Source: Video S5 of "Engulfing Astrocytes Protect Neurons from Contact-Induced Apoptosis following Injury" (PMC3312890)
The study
The authors cut mixed cultures of mouse brain cells with a scalpel as an in vitro model of brain injury, then follow how the cell types behave around the cut and towards dead cells and debris. The cultures hold neurons, astrocytes and oligodendrocytes, differentiated for 8–10 days from embryonic day 14 (C57/BL6) cortical stem cells on coated glass.

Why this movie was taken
It is a close-up time-lapse beside a cut, to follow individual cells. It is a single grey panel of transmitted light (apparently phase contrast), with no fluorescent marker; the authors tell cell types apart by shape and behaviour. Dashed lines: the scratch. Blue arrowhead: a neuron described as healthy at first. Green stars: other neurons. Yellow A: an astrocyte. Dead cells are also present in the culture. The paper gives 5 min between images for its analysed videos, probably also here (144 frames, so about 12 h if none were dropped); no clock is printed and the start time after injury is not stated. Scale bar 10 µm.

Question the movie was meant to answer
How do neurons and astrocytes near the cut behave around dead cells, and what becomes of the marked cells?

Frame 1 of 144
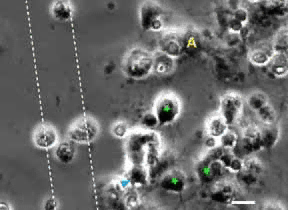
This culture is a small piece of brain tissue chemistry rebuilt on glass: neurons lie on and among flat astrocytes, which normally buffer potassium and glutamate, supply metabolites and, as other work shows, can engulf dying cells. Without blood there are no recruited macrophages, and microglia are probably scarce because cortical stem cells do not normally produce them, so clearance here may fall largely to astrocytes. The scalpel tears cells open and leaves corpses and debris beside survivors. The experiment asks whether astrocytes respond to that material, and whether contact with it harms neurons.

At the start, the injury has already stripped the cut almost bare, leaving a few rounded, granular cells in and along it that are probably dead or dying. Beside it, the starred neurons keep compact, smooth, phase-dark bodies, the uppermost with a strong halo that indicates a thick, raised soma. The arrowhead neuron also has a dark soma, but it sits tightly against neighbouring cells and granular material. The astrocyte at A is so thin and spread that its margin is hard to trace, with rounded bodies lying against or over it. One image cannot show whether these are attached, engulfed or merely overlying, and shape alone cannot prove which cells are dead.

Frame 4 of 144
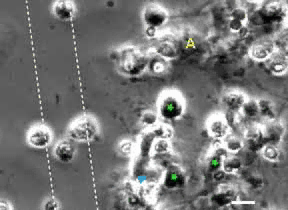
Within about 15 minutes, if images are 5 minutes apart, the living cells beside the cut are already reshaping and jostling the material around them, while the cells in the cut barely change. The uppermost starred neuron retracts its tapered lower end and rounds up under a thicker halo. This probably reflects cytoskeletal contraction or weaker adhesion, and its smooth, dark soma shows no sign of death. The lower starred neuron stays compact.

The arrowhead neuron's dark, round soma becomes hard to separate from its neighbours as an elongated body extends alongside it. It could be moving, flattening or being overlain, so neither death nor engulfment is established. Next to the astrocyte-rich upper area, granular bodies shift and deform together, which fits traction by underlying astrocyte membrane, though passive movement is possible.

The A label alternates between this upper area and a patch between the arrowhead neuron and the lower starred neuron. An astrocyte therefore probably lies against both neurons, either as a second cell or as part of one widely spread cell.

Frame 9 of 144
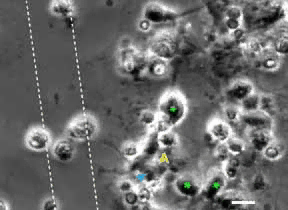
The neurons beside the cut are alive and motile. Over about 25 minutes, if images are 5 minutes apart, the two lower starred neurons each travel roughly 6–9 µm and end up close together, keeping smooth, dark somata. That speed fits active migration, with actomyosin shifting the soma, though pulling by underlying astrocyte membrane could contribute. The uppermost starred neuron extends its lower end again towards the granular bodies, so its earlier rounding was reversible. A thin dark process now reaches towards it from the upper astrocyte-rich area; it could be an astrocyte process or a neurite.

The elongated body beside the blue arrowhead may be the marked neuron itself, since the arrowhead stays by its lower end. It loses its bright halo and its outline becomes broken, so it is probably flattening or being overlain by neighbours; death is not established. A now marks the astrocyte patch next to it, but no engulfment can be resolved. The granular cells in the cut barely move, consistent with being dead.

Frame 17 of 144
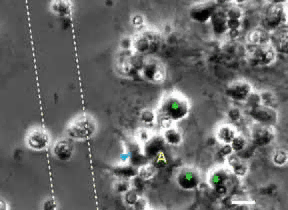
The neurons are migrating and testing attachments, while the granular cells in the cut stay still. The fastest, an unmarked neuron near the top, follows its long leading process about 20 µm to the astrocyte-rich cluster in some 40 minutes, if images are 5 minutes apart. Its process shortens as the soma arrives, which fits actomyosin pulling the cell body forward. The uppermost starred neuron first stretches towards the cells above it, then draws back and rounds up, so that contact probably bore tension before slackening or detaching.

The arrowhead neuron also looks alive: a dark soma beside the marker shifts several micrometres towards the cut, and fine processes sweep out ahead of it. That makes lasting flattening, suggested earlier, less likely, although a second elongated body lies just below and the two are hard to separate. The lower starred neurons move only slightly; the right one now touches small round bodies, possibly debris, and keeps a dark soma. Beside A, engulfment remains unproven.

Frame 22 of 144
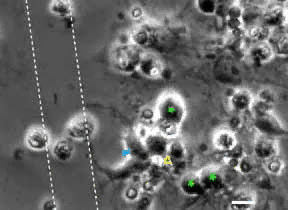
The cells beside the cut are probing the empty space and drawing closer to their neighbours. Below the arrowhead, an elongated living cell, probably the marked neuron or the one pressed against it, lengthens into a smooth, curved, tapering process whose tip now nears the cut margin. A fainter thin arc runs towards the granular cell on that margin; it could be a neurite or the edge of an astrocyte lamella, so contact with that probably dead cell is not established.

The lower starred neurons now abut, still dark and smooth, through active migration or through traction by the astrocyte beneath. The uppermost starred neuron presses against a granular body, and one halo surrounds both, which suggests close contact; its dark soma shows no damage yet. In the astrocyte-rich upper area, a flat oval with dark spots comes into view, probably an astrocyte nucleus with nucleoli. Engulfment beside A remains unproven.

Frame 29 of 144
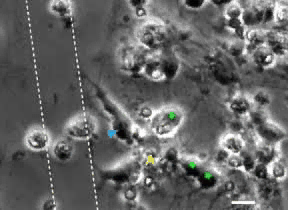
The neurons are sorting themselves out of the crowded cluster. The arrowhead neuron pulls free and builds a leading process roughly 25–30 µm long that reaches the cut margin, thickening along the line of the earlier thin arc as its dark soma shifts towards it. That arc was therefore probably its neurite, and the tapering cell below is a separate cell, now left behind. Microtubule extension with actomyosin traction would explain this; its shape still looks healthy.

At the uppermost star, a dark soma slides off and travels about 17 µm in some 35 minutes, if images are 5 minutes apart, into the granular cells above, trailing a tail that shortens. The star stays on a pale, granular oval, so my earlier reading of an undamaged starred soma may describe the departing neuron. The oval could be a dead cell newly uncovered or a starred neuron losing contrast as it is damaged.

The lower starred neurons stay dark and paired, drawing towards A, where granular bodies regroup but uptake remains unproven.

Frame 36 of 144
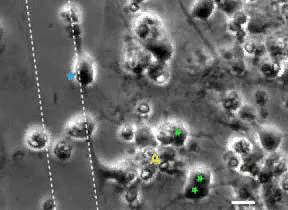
The arrowhead neuron migrates to the cut in jumps. It first shortens its long leading process while the soma barely moves, then the soma travels nearly 30 µm, more than half of it within about 5 minutes if images are 5 minutes apart and none were dropped. Actomyosin contraction against adhesions at the front, with release of the rear, would explain such a jump. The neuron then stops at the margin, dark and smooth. Its front is joined by a beaded strand to the granular, probably dead cell above, which has just shifted several micrometres towards it, so the contact may bear tension.

The lower starred neurons pivot around each other and compact into one dark block, with no sign of damage. At the uppermost star, a dark soma re-emerges against the granular body. My suggestion that the starred neuron was losing contrast through damage is therefore weakened; it was more likely overlain or flattened. Both now lie closer to the debris at A, but uptake remains unproven.

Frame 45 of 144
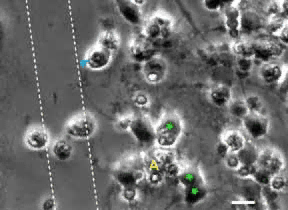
A granular, probably dead cell is drawn against the arrowhead neuron, which then loses its healthy form. The beaded strand between them shortens and the granular cell travels about 20 µm in some 25 minutes, if images are 5 minutes apart. Contraction of the strand would explain this, although pulling by unseen astrocyte membrane, or movement of the granular cell itself, is also possible. The neuron keeps a dark, angular soma at first, then narrows; small round bubbles appear at its edge, which fits membrane blebbing, and its lower process is withdrawn. About 20 minutes after its soma was last fully dark, it is round, granular and bright-edged, still joined to that cell. This suggests early degeneration after contact, but reversible stress is possible and the sequence does not prove cause.

The uppermost starred neuron also loses its dark soma beside its granular partner, reviving the possibility of damage. The lower pair shifts about 5 µm to the debris at A, where its upper member pales. Contact is not quickly harmful to every neuron: a dark one leaves the upper granular cluster behind a leading process, covering about 20 µm.

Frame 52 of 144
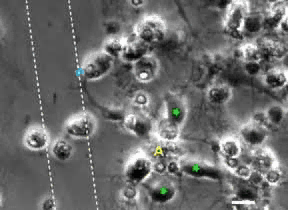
The arrowhead neuron keeps moving after contact with the granular, probably dead cell, but it does not regain a smooth soma, so its mobility does not show recovery. It slips roughly 6 µm off that partner within about 5 minutes, if images are 5 minutes apart, then bends and stretches an arm back towards it until they touch again. Its soma darkens partly for some 15 minutes, then turns mottled again, with small bright bubbles along its cut-facing edge that fit continued blebbing. In other work, stressed neuronal cells recovered even from profound blebbing (PMC10329692), so its death is not settled. A neighbour below extends a thin process up to it, and a dark swelling, perhaps its soma or a growth zone, moves into that process.

The starred neurons fare better. The lower pair separates: one darkens and stretches into an approximately 18 µm spindle, while the other travels about 14 µm beneath A, consistent with active migration. The uppermost starred neuron also darkens and stretches away from its granular body without letting go. Between A and the cut, a dark cell withdraws its process and compacts towards the debris. Uptake remains unresolved.

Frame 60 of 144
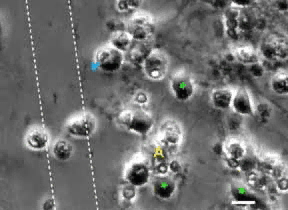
The starred neurons break away from the debris around A, which shows that contact with it is reversible and has not disabled them. The uppermost one stays joined to its granular body for most of the interval, then lets go and jumps about 8 µm within about 5 minutes, if images are 5 minutes apart, probably as tension overcomes adhesion. Its soma rounds up dark, so my suspicion of early damage loses support. The granular body stays behind, perhaps held by the astrocyte or the substrate.

The spindle-shaped neuron bends its leading process and travels roughly 20 µm away from A, while the lowest starred neuron stays dark beneath it. Farther from the cut, an unmarked neuron stretches into a teardrop and follows its process to another cell.

The arrowhead neuron instead withdraws about 5 µm from the cut and rounds against the granular cluster. It pales for some 20 minutes, its soma reduced to a clear, swollen body holding bright bubbles, then darkens abruptly on one side while the other stays pale and granular, so it is altered rather than restored. The strand to its lower neighbour thins and disappears, so their link was transient. The small bodies at A persist, and uptake remains unproven.

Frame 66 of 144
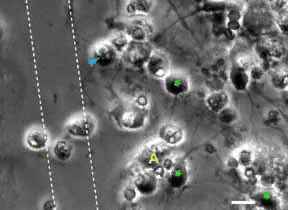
The cells beside the cut keep trading contacts, so attachment to granular, probably dead cells is still reversible for some neurons. The unmarked teardrop neuron leaves its granular neighbour and travels about 10 µm, mostly within some 10 minutes if images are 5 minutes apart; its soma follows the leading process and trails a thin one, which fits actomyosin-driven migration. The uppermost starred neuron extends and withdraws its lower end, then settles, still dark, against a granular cell joined to the arrowhead neuron's cluster.

At A, the starred neuron moves around the debris by roughly 8 µm and keeps a dark soma. The patch gains a common bright margin while its small bodies shift together, so the astrocyte is probably contracting or thickening around them, though uptake remains unproven.

The unmarked cell between A and the cut abruptly loses its dark soma in the last 5 minutes. This could be early death, or sudden flattening. The arrowhead neuron stays attached, dark on one side and granular on the other, with no further decline.

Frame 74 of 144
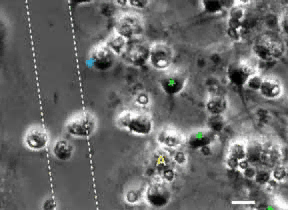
The neurons near the cut leave debris as readily as they reach it, so nothing here yet shows lasting harm from contact. The starred neuron at A first sends a leading process to a small dark, rounded cell farther from the cut; the process thickens and shortens, and the soma ends about 18 µm from its start after some 40 minutes, if images are 5 minutes apart. This again fits actomyosin-driven migration. The uppermost starred neuron probes downward, withdraws, then parts from its granular neighbour, still dark.

The unmarked cell between A and the cut stays pale and spread for most of the interval, then compacts and regains a dark soma, which weakens my suspicion of early death.

The astrocyte patch loses its thick bright margin and its small bodies spread apart, so its contraction was probably temporary. The bodies remain visible, with uptake unproven. The arrowhead neuron stays attached to the granular cluster, dark on one side, its fate open.

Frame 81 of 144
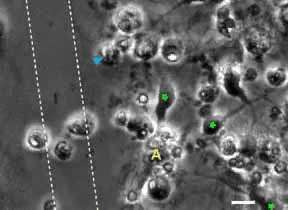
Two neurons are still migrating while the arrowhead neuron deteriorates in contact with the granular cluster. The arrowhead neuron keeps a smooth, dark rim at first, but over the last 20 minutes or so, if images are 5 minutes apart, its soma becomes smaller, mottled and granular. This fits shrinkage and early death, yet it has darkened again after a similar look, so neither death nor harm from the contact is proven.

The starred neuron that left A flattens and, within about 10 minutes, shows a dark process reaching more than 35 µm, which crosses the leading process of an unmarked neuron. It thickens along a thin line that was already faintly there, perhaps an existing neurite. The soma then follows by about 8 µm and rounds up dark. The uppermost starred neuron withdraws one downward process, grows another to the debris above A, then pushes its soma into it. Both show the extend-then-pull cycle of neuronal migration, and the second shows a neuron returning to debris.

The unmarked cell between A and the cut gains a bright, round vesicle and turns mottled again, its fate unclear. Uptake at A remains unproven.

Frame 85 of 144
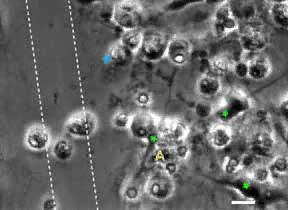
Healthy neurons keep migrating, while the arrowhead neuron shows no recovery and another cell begins to swell. The uppermost starred neuron pushes into the debris above A, its marked position shifting about 19 µm in some 20 minutes, if images are 5 minutes apart. It leaves a thin trailing process behind, and a dark process then appears below it, running past A. Its soma loses its distinct dark outline, probably because it is squeezing through or being overlain; damage or uptake is not established.

The starred neuron farther from the cut and the unmarked neuron whose process it crossed converge into one two-lobed dark body, the unmarked soma leaving granular material behind. A third starred neuron extends a process, then jumps more than 10 µm, mostly in the last 5 minutes, which fits actomyosin traction.

The arrowhead neuron, still mottled and now paler, shifts about 4 µm from the cut together with the granular chain. Cells in the cut stay put, so this is local pulling, probably by astrocyte membrane. The cell between A and the cut rounds up and swells, with clear cytoplasm spreading as its dark part shrinks to one side. This looks more like loss of volume control than its earlier paling, but it has darkened again once before.

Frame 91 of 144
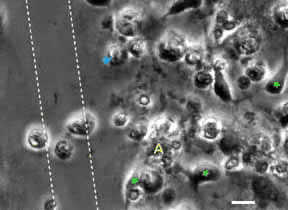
Neurons keep leaving debris in good shape, while a cell beside A swells and collapses and the arrowhead neuron stays mottled. The starred neuron buried above A slides down the process it had sent past A, covering about 17 µm in some 10 minutes if images are 5 minutes apart. Its soma emerges dark and settles against the rounded cell below, so it was squeezing through the debris or overlain, not taken up or disabled.

The cell between A and the cut balloons into a clear sphere about 11 µm across, its contents pressed to one side, then collapses in a single step to a mottled body of about 7 µm. Swelling followed by abrupt collapse fits rupture of the membrane, so this cell has probably died, though nothing here reports membrane integrity.

The two-lobed pair splits: the starred neuron ends about 25 µm away and its partner becomes a dark teardrop. The third starred neuron follows its leading process about 18 µm towards A. Both make their biggest jump in the same step as the collapse, so dropped frames could exaggerate the speed, though actomyosin traction still fits. The arrowhead neuron drifts a few micrometres from the cut and returns with its small granular neighbour, as the chain parts beyond them; this suggests tension and release. Uptake at A remains unproven.

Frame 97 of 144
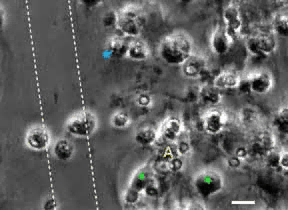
The neurons show two diverging behaviours: some keep migrating, while others in contact with granular cells lose definition. The unmarked teardrop neuron first rounds up against a neighbouring dark cell, then sends a process away from A and follows it. Its soma moves about 18 µm in some 15 minutes, if images are 5 minutes apart, and compacts dark again. This repeats the extend-then-pull cycle and leaves behind the granular body it had touched. The round neighbour it left becomes smaller and mottled, perhaps early damage, though flattening or overlap could look the same.

The third starred neuron extends a process away from A, withdraws it and rounds up dark, still healthy-looking. Another starred neuron leaves the view, so its fate is lost. The large rounded cell beside the lowest star gives way to small bodies, fitting collapse or covering by astrocyte membrane.

The arrowhead neuron darkens again along one side, but it is smaller than before and stays granular and bright elsewhere. It has no process and moves little, so damage is likely but death is not yet settled. Near A, the granular patch resolves into separate round bodies: they could be debris or internalised material, so uptake remains unproven.

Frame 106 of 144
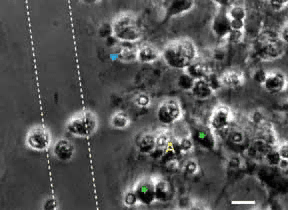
Healthy neurons still migrate through the debris, while the arrowhead neuron's decline now looks more lasting. If images are 5 minutes apart, the third starred neuron stays near its place for about 20 minutes and touches a dark neighbour. It then stretches into a smooth spindle and travels about 17 µm in 25 minutes, settling against the debris beside A, consistent with actomyosin traction. The lowest starred neuron draws back several micrometres from A, its dark soma plain again. A rounded cell reappears beside it, so covering by membrane now seems likelier than the collapse I suggested.

The arrowhead neuron abruptly loses its dark side midway and stays pale and granular for some 25 minutes, drawn a few micrometres from the cut with its granular chain. Degeneration is likelier, though it has darkened again twice before and cause is unproven. A neuron entering from above reaches a process towards this cluster, then shortens it, its soma still dark. Nearby granular cells clump and those at A regroup, perhaps through astrocyte traction; uptake remains unproven.

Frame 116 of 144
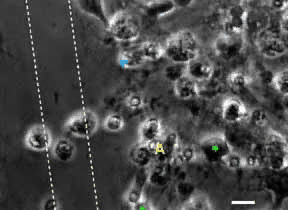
The astrocyte at A appears to be gathering debris while neurons leave it. A granular, probably dead cell above A slides about 11 µm into the patch, mostly within the first 35 minutes if images are 5 minutes apart. It stays round and grows no leading process, which fits traction by astrocyte membrane better than migration. A pale, flat oval is briefly exposed between it and the third starred neuron, probably an astrocyte nucleus or thick cytoplasm. Uptake is still unproven.

The third starred neuron lengthens, flattens, then rounds up dark about 8 µm farther from A. The lowest starred neuron moves a similar distance away, while the rounded cell beside it ends up near A's debris; they stretch a strand between them as they part.

The arrowhead neuron regains no smooth soma and merges with its granular partner into a ragged chain, so degeneration is now the likeliest reading, with cause unproven. A dark cell entering from above reaches a tapering process to the granular cell over this chain; a second extends one and withdraws it.

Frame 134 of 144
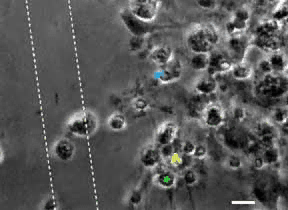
The cells and debris beside the cut are being drawn together, probably by astrocyte contraction. Over about 90 minutes, if images are 5 minutes apart, the arrowhead neuron and its granular partner retreat roughly 15 µm from the cut, mostly early and late. The debris at A shifts about 7 µm the same way and packs into a rosette. A haloed granular cell farther from the cut instead moves about 8 µm towards it, while two cells at the cut stay put, so this looks like local convergence rather than retreat of the whole layer. The arrowhead neuron shows no leading process or smooth soma, so it is probably being dragged, and degeneration remains likeliest. Uptake is still unproven.

The third starred neuron touches A's debris, then grows a process away from it, stretches into a dark spindle and leaves view within about 45 minutes, so contact did not disable it. Another starred neuron, perhaps the lowest one returning, enters from below and settles against the debris, trailing a thin process. It is now round and slightly mottled, too early to call damage.

A rounded cell in the cut slides off to the far side without a process. It was probably weakly attached, drifting or pulled.

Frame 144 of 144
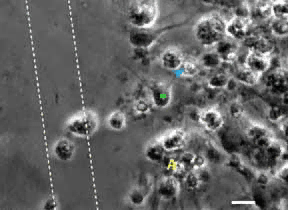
A migrating neuron crosses the debris unharmed while the arrowhead neuron shrinks to a remnant in the last image. The starred neuron sends a thin process about 40 µm out of the debris at A, past a small round body and towards granular bodies near the arrowhead. Its dark soma then squeezes out along it, pauses as a teardrop and jumps again, covering about 36 µm in 50 minutes if images are 5 minutes apart. This fits actomyosin-driven migration. The round, mottled cell I took for this neuron stays beneath A, so the two had probably overlapped.

The arrowhead neuron keeps its granular oval until the last image but one, then appears as a small, bright, speckled remnant farther from the cut. One image cannot show that this shrinkage lasts, but the cell has lacked a smooth dark soma throughout this interval, so death is very likely. It followed long contact with a granular cell, which suggests but does not prove harm by contact, since other neurons left debris intact.

The astrocyte at A keeps its debris packed, briefly showing a bright, raised margin as the neuron emerges, but uptake was never resolved.

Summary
In this injured culture, neurons migrate through debris while astrocytes, probably by contracting, gather it. Times assume 5 minutes between images and count from the start of the movie. Neurons typically extend a leading process and the soma follows in jumps, the two-step cycle known from other migrating neurons (PMC7490296). The arrowhead neuron reaches the cut this way by about 2.9 h (frame 36). A granular, probably dead cell is then drawn against it, and by 3.7 h it has blebbed and rounded. It still changes shape, but pales into a swollen body at about 4.5 h. It darkens again on one side only (about 4.7–6.8 h), fades, darkens once more, and has no lasting dark soma after 8.3 h. It is dragged away from the cut and is a small, speckled remnant in the last image, very probably dead.

Several starred neurons touch debris, leave and keep dark, smooth somata; one crosses the debris at A in the last 50 minutes. An unmarked cell between A and the cut swells and collapses at about 7.4 h and probably dies. The astrocyte-rich patch at A thickens around small bodies near 5.4 h, relaxes by about 6 h, and packs debris together after about 9 h. Several granular cells in the cut barely move.

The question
The movie answers this partly. Starred neurons repeatedly approach, touch and leave debris (frames 52, 60, 91, 144), so brief contact is not necessarily harmful. The arrowhead neuron goes from migrating (29, 36), through contact with a granular cell and blebbing (43–45), to one-sided darkening (57–82), pale granular form (101 onwards), dragging (134) and a probable corpse (144). One possible reason for the difference is that the starred neurons mostly touched debris held on the astrocyte at A, whereas the arrowhead neuron met a loose corpse at the cut margin. This is only a guess: the unmarked cell that collapsed also lay beside A, and injury stress or a prior defect could explain either death. In a companion movie (Video S4), a neuron blebs and pales on touching a corpse, which the authors describe as death. Some starred neurons leave view, so their fates are unknown. The astrocyte at A appears to gather debris (66, 116, 134), as one does more plainly in Video S1, but phase contrast here never separates engulfed from overlying bodies, so uptake is not shown. Neurons also migrate among granular clusters in the uninjured culture (Video S3), so neither is specific to injury.

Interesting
1. A neuron may move a corpse. A granular cell travels about 20 µm to the arrowhead neuron as the beaded strand between them shortens (frames 36–45). The strand may bear neuronal tension; moderately sure, since astrocyte membrane could also pull. Test by laser-cutting the strand, with neurons and astrocytes labelled differently.

2. Regained darkness is not proof of recovery. The arrowhead neuron and the unmarked cell (frames 66–74) both darken again before failing, and the neuron described as dying in Video S4 also darkens again. Yet stressed neuronal cells can recover even from profound blebbing in other work (PMC10329692), so these cells may have passed through a stage that could still be rescued; low to moderate confidence. Test with calcium, cytochrome c and caspase reporters plus a membrane-impermeant death dye, in three dimensions.

3. Cells and debris converge (frames 116–134): the arrowhead neuron and the debris at A move roughly 7–15 µm away from the cut, a haloed cell farther off moves about 8 µm towards it, and cells at the cut stay put. Astrocyte contraction could concentrate debris for later uptake; moderately sure of local pulling, less of its source. Test with labelled astrocyte actin, traction-force imaging, myosin inhibition and pH-sensitive debris.

